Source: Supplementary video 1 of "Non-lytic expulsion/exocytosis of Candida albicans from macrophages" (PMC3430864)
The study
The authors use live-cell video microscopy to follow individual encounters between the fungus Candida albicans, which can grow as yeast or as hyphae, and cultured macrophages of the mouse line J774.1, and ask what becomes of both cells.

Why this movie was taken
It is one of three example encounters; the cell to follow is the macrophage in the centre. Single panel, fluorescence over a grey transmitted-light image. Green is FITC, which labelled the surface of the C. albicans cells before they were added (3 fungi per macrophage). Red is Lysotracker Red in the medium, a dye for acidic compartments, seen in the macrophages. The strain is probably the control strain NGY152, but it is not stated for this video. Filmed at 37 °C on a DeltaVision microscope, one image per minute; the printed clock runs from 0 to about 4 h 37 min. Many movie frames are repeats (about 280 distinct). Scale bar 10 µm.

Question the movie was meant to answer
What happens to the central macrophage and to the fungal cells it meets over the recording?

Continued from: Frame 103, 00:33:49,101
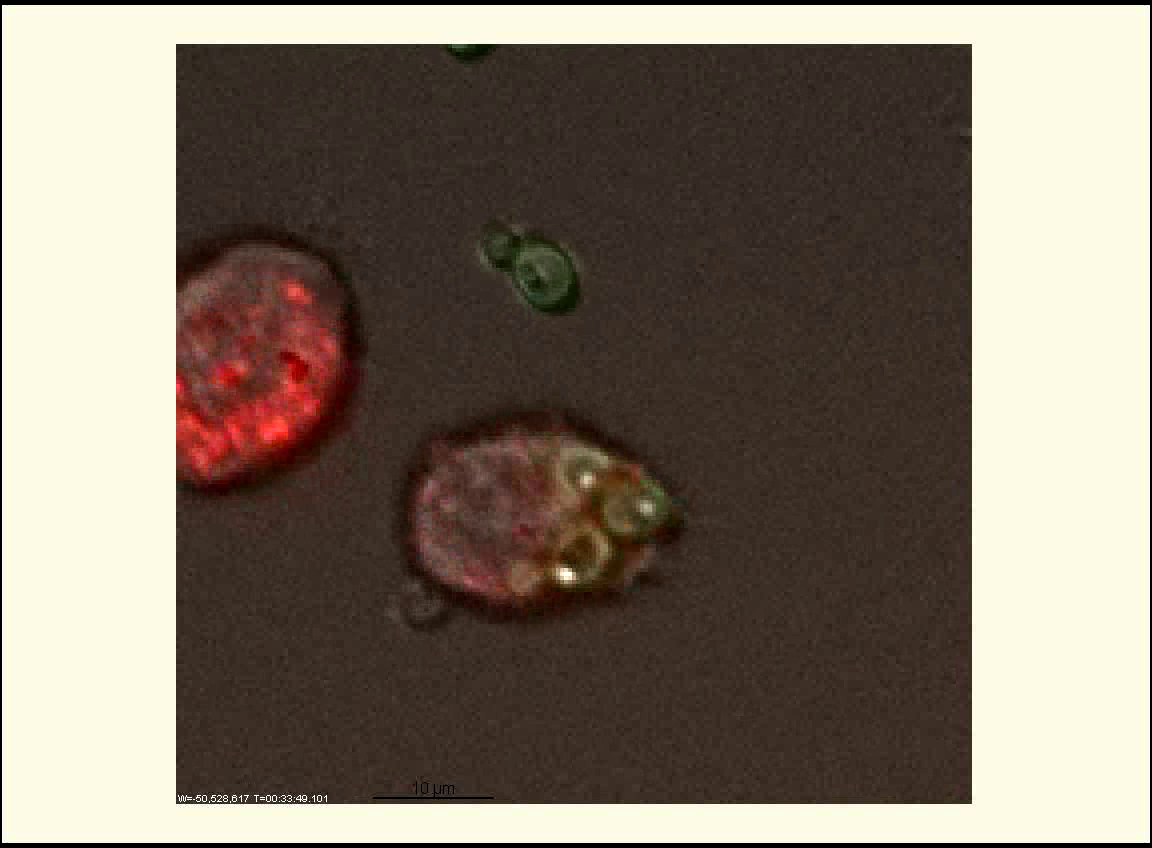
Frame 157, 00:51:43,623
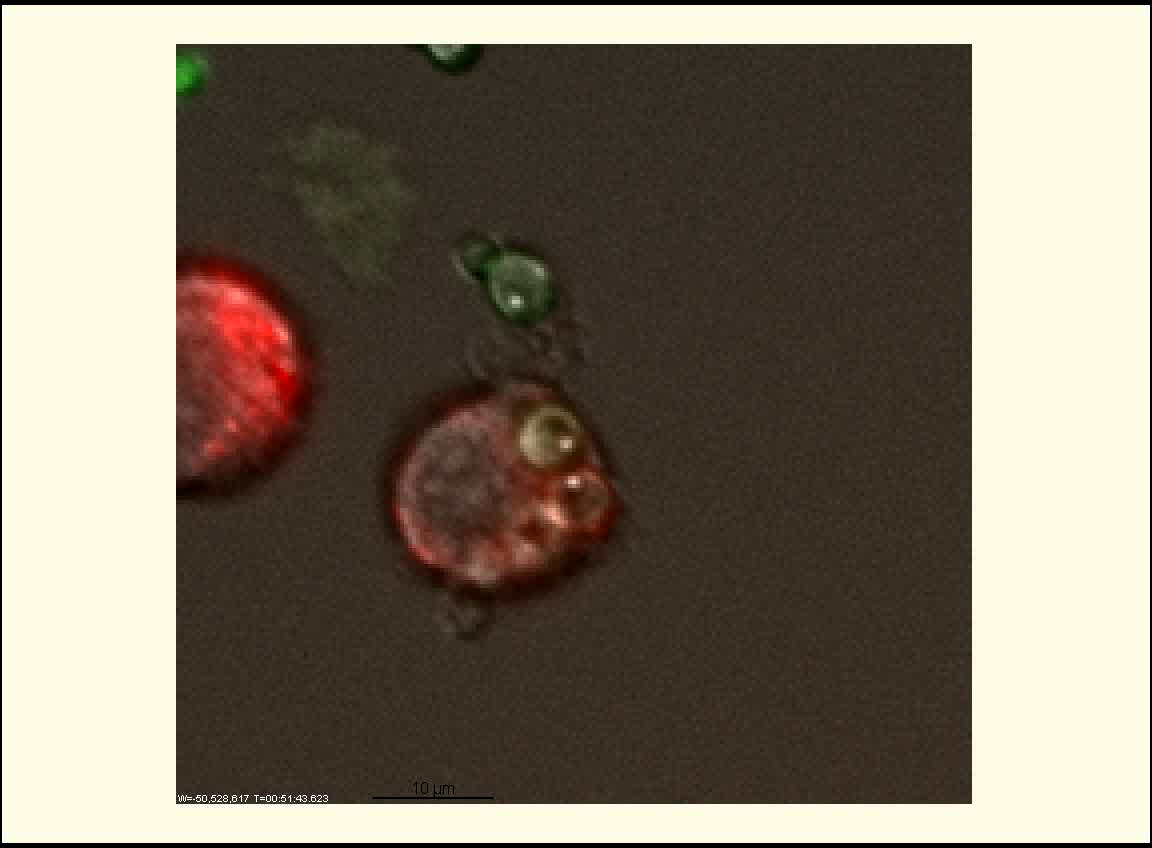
The central macrophage now gives the clearest sign yet of a mature phagosome. Between about 37 and 43 minutes, Lysotracker gathers as a bright rim around one swallowed yeast, as expected if acidic fluid fills the narrow space between wall and phagosome membrane, probably after lysosome fusion. Its companions lack such a rim, so the phagosomes may differ in maturity. By 46 minutes the rim has broken into patches as the cargo shifts. Reorientation or focus could explain this; FITC does not recover there, which argues against a large pH rise. The outermost yeast's earlier FITC brightening did not last, favouring refocusing.

The fungi remain round, without visible hyphae. The cell rounds up and by 52 minutes sends vesicle-free ruffles to the budded yeast, near or touching its mother cell but not enclosing it.

The neighbour moves its acidic compartments toward the side facing the central cell, where Lysotracker becomes more intense, and extends only brief processes. The unlabelled sphere is visible again, so its fading was probably focal.

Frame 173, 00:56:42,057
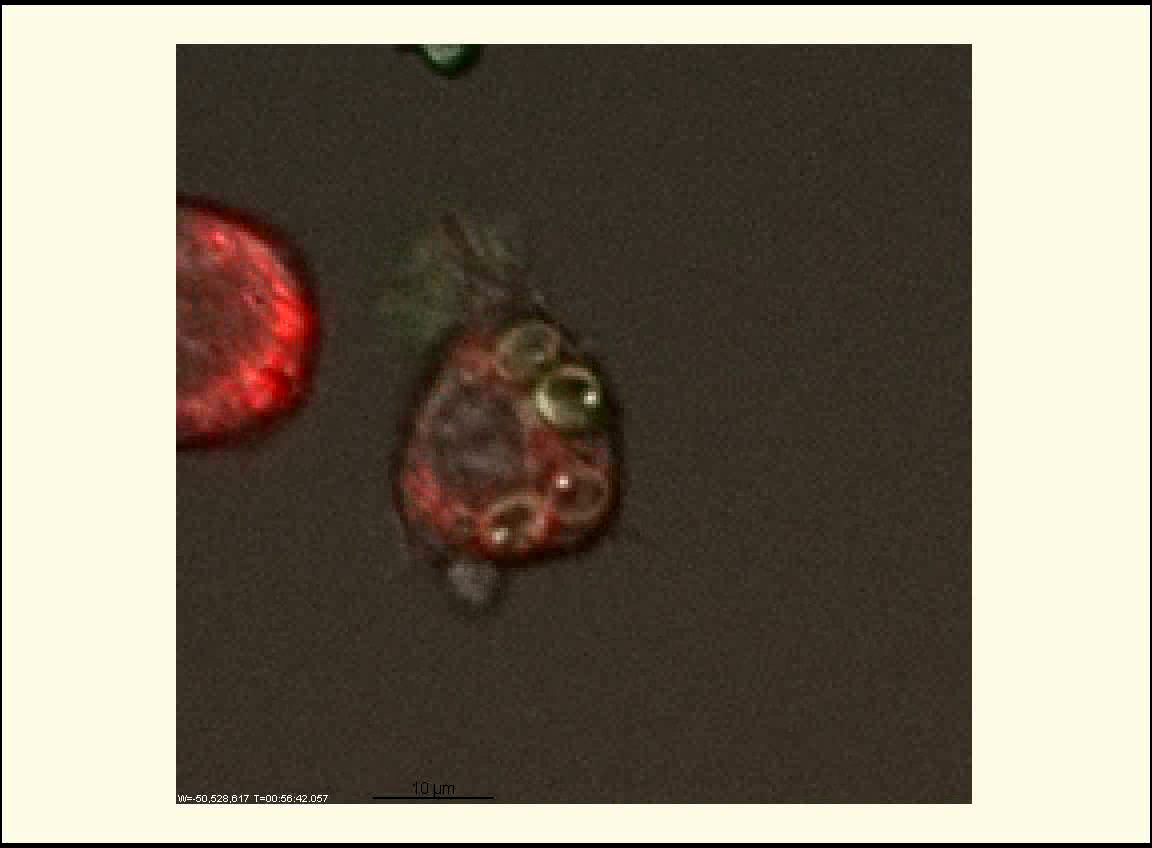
The central macrophage finally captures the budded yeast and probably acidifies its phagosome within minutes. By about 53 minutes thin ruffles flank the yeast, with a Lysotracker-positive spot beside it. A minute later the cell has stretched over the mother yeast, which has barely moved, and the bud lies at the margin. FITC is still evident then but is largely lost by about 56 minutes, as the cell shortens and draws the yeast inward. This abrupt dimming repeats that of the chain, supporting rapid proton pumping after closure, although no bright Lysotracker rim forms. The bud is no longer distinct, perhaps hidden or out of focus.

The earlier meals spread through the cytoplasm, some now opposite the newcomer. One looks more oblong, which could be a turned yeast-bud pair or early growth; no hypha is clear. Long strands persist at the front, overlapping a faint, out-of-focus FITC-positive cloud that has drifted in, without clear uptake.

The neighbour shifts the same way, its acidic compartments still concentrated on the side facing the central cell.

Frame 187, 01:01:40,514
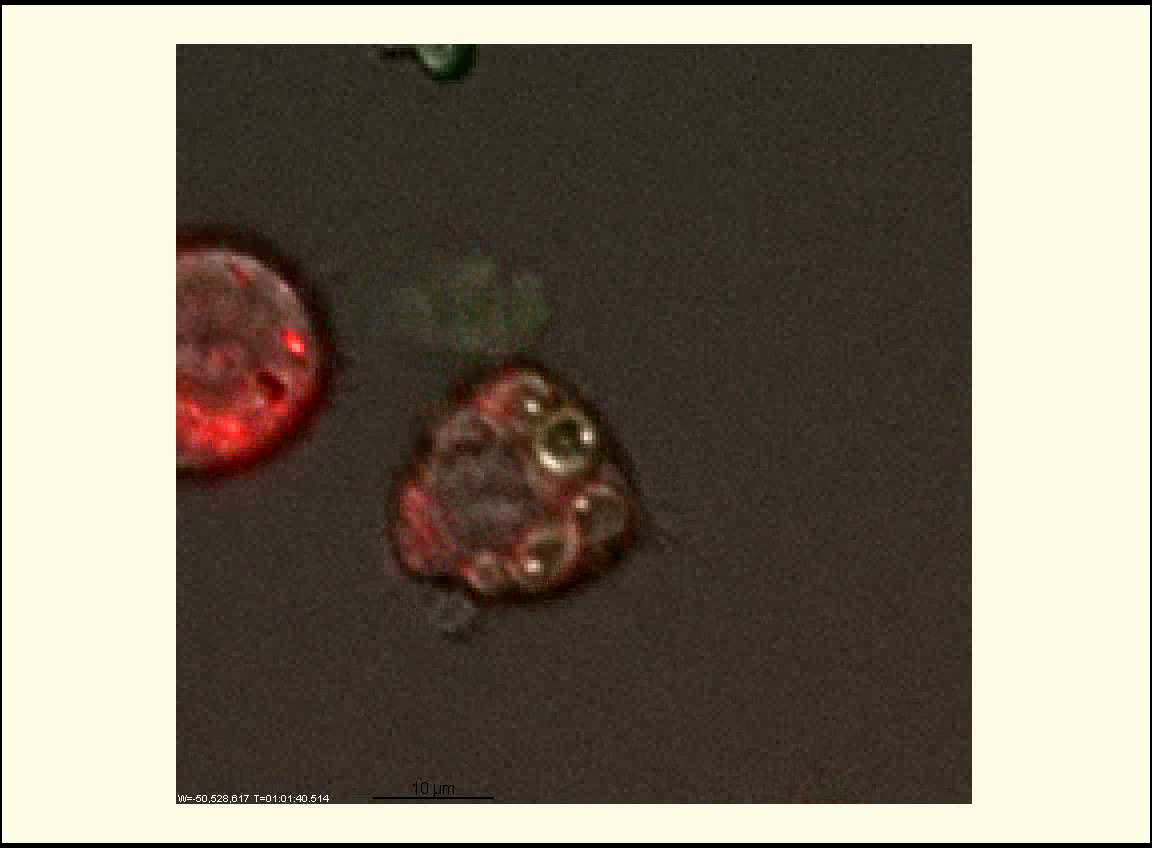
The central macrophage abandons its reach and pulls back with its meal. At about 58 minutes Lysotracker signal enters the base of the front strands, and by 60 minutes the front has become a tapered, cytoplasm-filled extension overlapping the FITC-positive cloud. It then retracts within about two minutes, probably by actomyosin contraction. The cell rounds and shifts about 3 µm away, leaving the cloud outside, which argues against its uptake. Fine spikes at one side could be retraction fibres or new filopodia.

The engulfed fungi stay round and arranged around the nucleus, with no hypha breaking out. The yeast with the strongest FITC outline changes little, so further acidification is not evident. A small round body beside a yeast at the rear is clearer; it could be a bud or a vesicle.

The neighbour creeps the same way, its acidic compartments moving from the side facing the central cell toward its new front, where the black particle it covers shows again among them. At the field's edge, a FITC-labelled yeast carries a thin, apparently unlabelled projection, possibly new growth but cut off by the edge.

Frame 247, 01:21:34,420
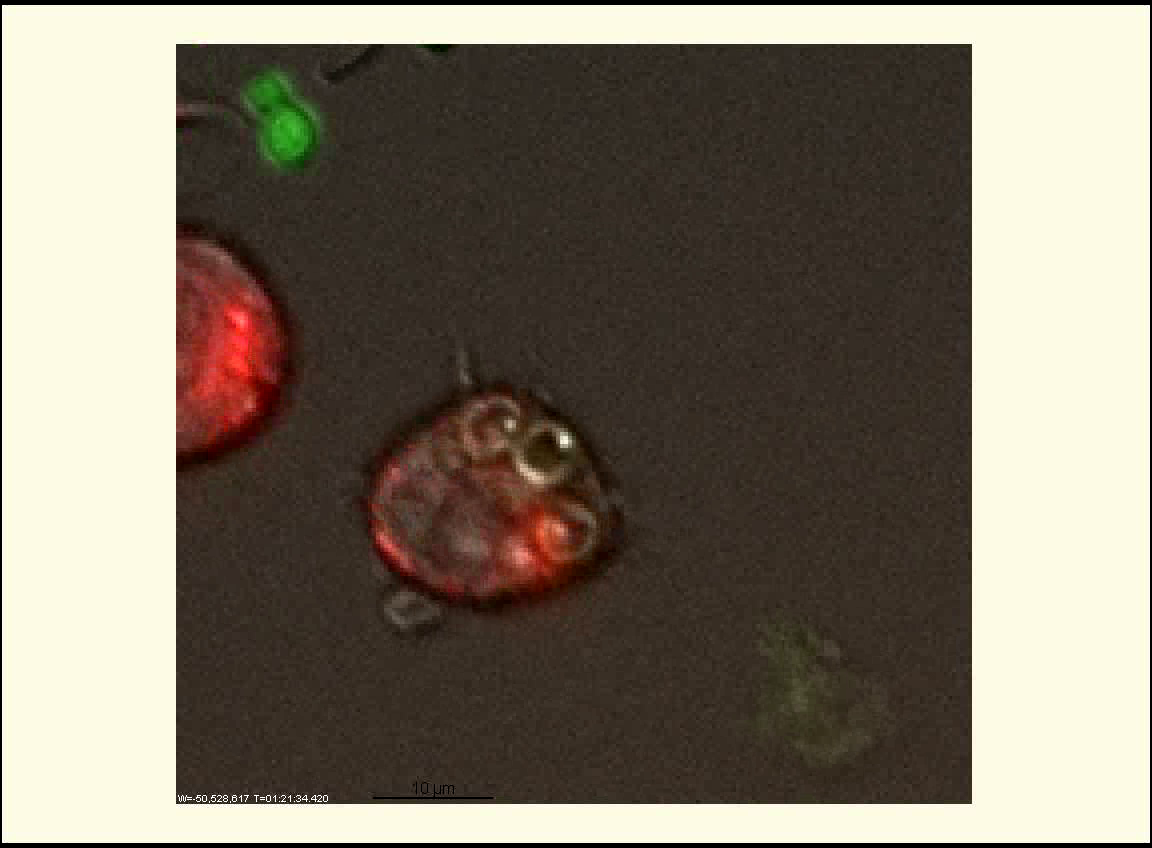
Two phagosomes inside the central macrophage probably leak briefly and are then reinforced, while a free fungus outside makes a hypha. At about 73.5 minutes FITC around two yeasts at the rear jumps about 1.7-fold from one image to the next, and by 76 it is nearly back; the other yeasts do not change. A pH rise unquenches FITC, so these yeasts probably lost their acidic surroundings for about two minutes. Lysotracker beside them then doubles by 82 minutes, as if lysosomes gather and fuse there. In other work phagosomes holding *C. albicans* show such pH flashes, explained by membrane tears that reseal (PMC6134096), and fungal growth calls in a second wave of lysosomes (PMC7713255). No hypha is visible inside, however, and one rear yeast is no longer distinct afterwards, most likely out of focus rather than digested.

The unlabelled projection from the yeast at the field's edge lengthens by 4–5 µm in 20 minutes, which confirms new growth. Warm, serum-containing medium typically induces this; engulfed yeasts can also start hyphae, but more slowly in acid (PMC6134096). A FITC-bright budded yeast arrives joined to a thin, curved strand from the edge, probably a process of another macrophage.

The central macrophage hardly travels, projecting and withdrawing thin spikes. The neighbour shifts its acidic compartments back toward it between about 67 and 71 minutes. The FITC-positive cloud passes by uneaten.

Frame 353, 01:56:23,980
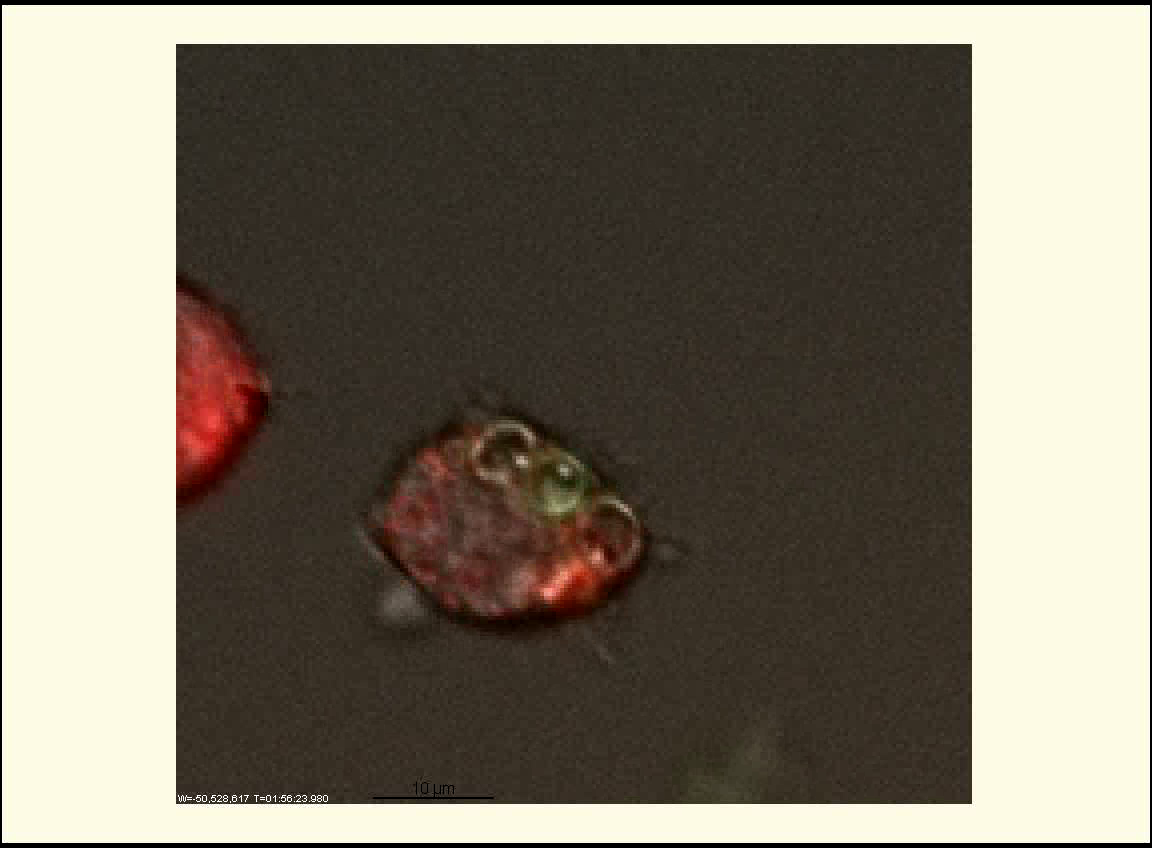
The central macrophage still contains its meal, but another phagosome may be losing acidity. At about 116 minutes the middle yeast's FITC outline rises by more than half from one image to the next, while its companions stay dim and the FITC-positive cloud outside keeps its brightness, so stronger illumination is not the cause. A local pH rise would unquench FITC, whether by membrane leakage or by fungal neutralisation. One late image cannot show whether it lasts, and the blurred external sphere leaves a focus contribution possible.

Beside the rear yeast that flashed earlier, Lysotracker is intense from about 87 minutes, then gathers in a patch to one side by 104–110. Acidic compartments probably cluster there and may have fused, but this yeast is not visibly digested. All three distinct yeasts remain round without hyphae, and the cell only reshapes, with short-lived spikes.

At the field's edge, another Lysotracker-positive macrophage reaches the FITC-bright budded yeast at about 85 minutes and appears to enclose it by 88. Its FITC stays bright until about 92, then falls by nearly two-thirds by 95–96 while round outlines persist, repeating the capture-then-quench sequence. The neighbour draws out to a point at the black particle on its margin, without contacting the central macrophage.

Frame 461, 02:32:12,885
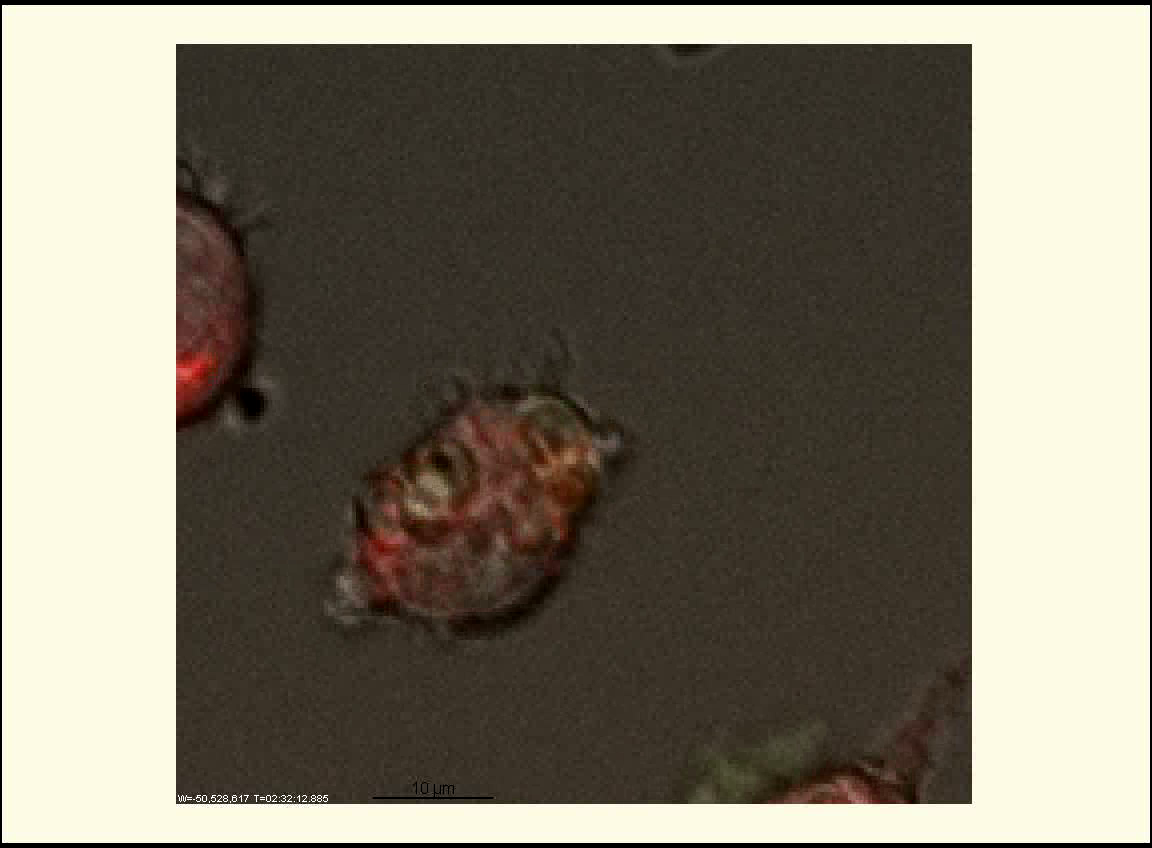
The central macrophage still contains its fungi more than two hours after swallowing the chain, with no hypha visible. The middle yeast's FITC brightening is gone within a minute, returns in one image at about 118.6 minutes and is gone again by 119, while the FITC-positive cloud outside stays even. Two such flashes fit a single phagosome that leaks and reseals better than a lasting loss of acidity, although focus cannot be excluded. The pale glint now inside that yeast is mostly refraction.

The phagosomes are also being rearranged. From about 128 to 140 minutes, the outermost yeast separates from its companions and ends up at the opposite end as the cell changes its long axis, probably through cytoskeletal forces and reshaping. The intense Lysotracker patch beside it disperses into weaker spots, some overlapping faint FITC. Its acidic compartments may have redistributed or fused, but no bright rim shows it. Fine spikes then extend beside this yeast.

The neighbour draws back and sideways with its acidic compartments at its lower side, uncovering the black particle that had overlapped it since the start. Another macrophage arrives by about 146 minutes with a long process, close to out-of-focus FITC-labelled material, without clear uptake.

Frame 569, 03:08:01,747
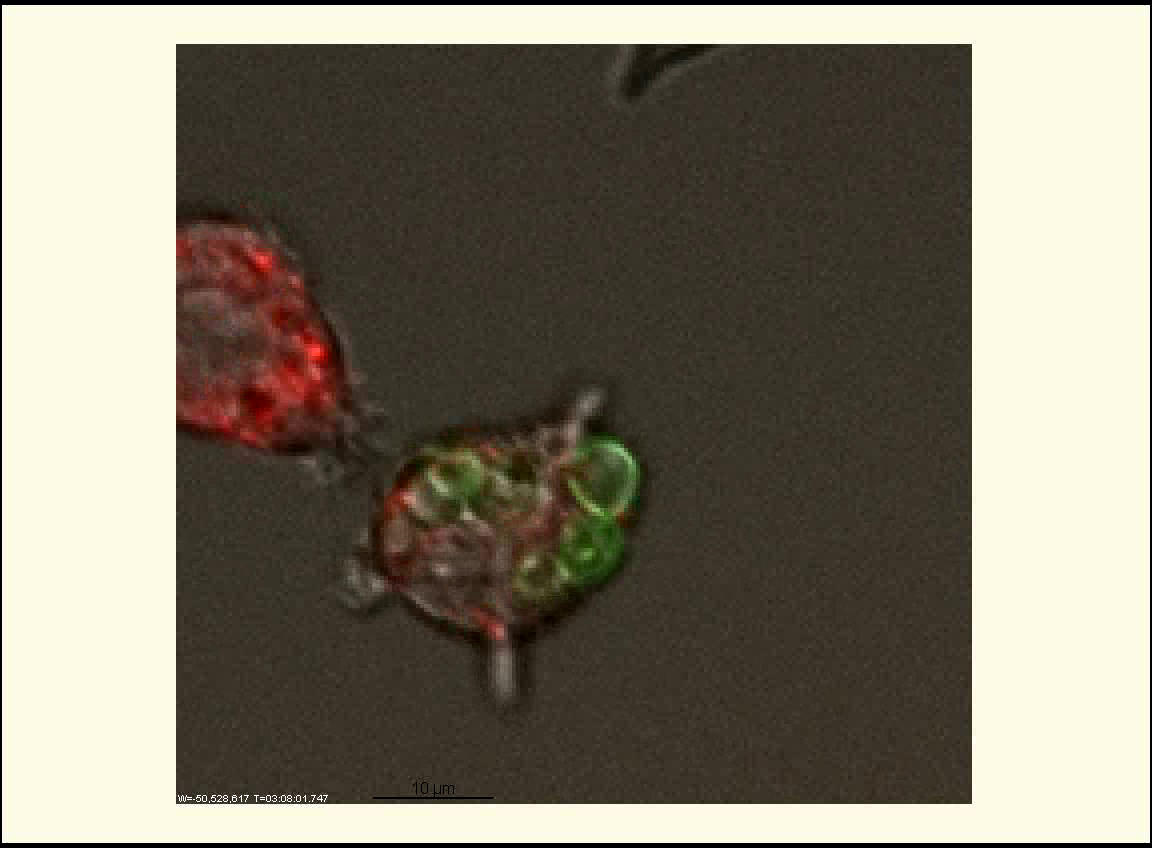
The swallowed fungi's phagosomes probably leak repeatedly before losing their acidity. FITC around yeasts at both ends rises about fourfold from one image to the next at about 163 minutes, falls within two, returns briefly near 166 and 173, then stays high from about 180. Lysotracker drops by about a quarter after the first flash, falls again at 180 and is left in scattered spots, while the neighbour stays bright, arguing against dye loss. In other work, similar flashes before a lasting pH rise were attributed to hyphal growth tearing phagosomes that at first reseal (PMC6134096). The synchrony across the cell suggests a shared compartment or failing proton pumping, although without an outside FITC reference in view an imaging cause is not fully excluded.

Growth becomes visible in the same minutes. The lower margin is drawn into a point by about 169, and an unlabelled projection lengthens there from 172. At the neighbour-facing end a short dark rod shows beside the unlabelled sphere at 169–176 and seems to continue as a dark band across the cytoplasm. A third projection stands beside the bulging yeast by 188. Their form suggests hyphae, but none clearly joins a fungus, and Lysotracker at the lower one's base leaves a macrophage protrusion possible.

Round outlines remain, so the fungi have not been visibly digested. The neighbour polarises toward the central cell, its ruffles nearly reaching it.

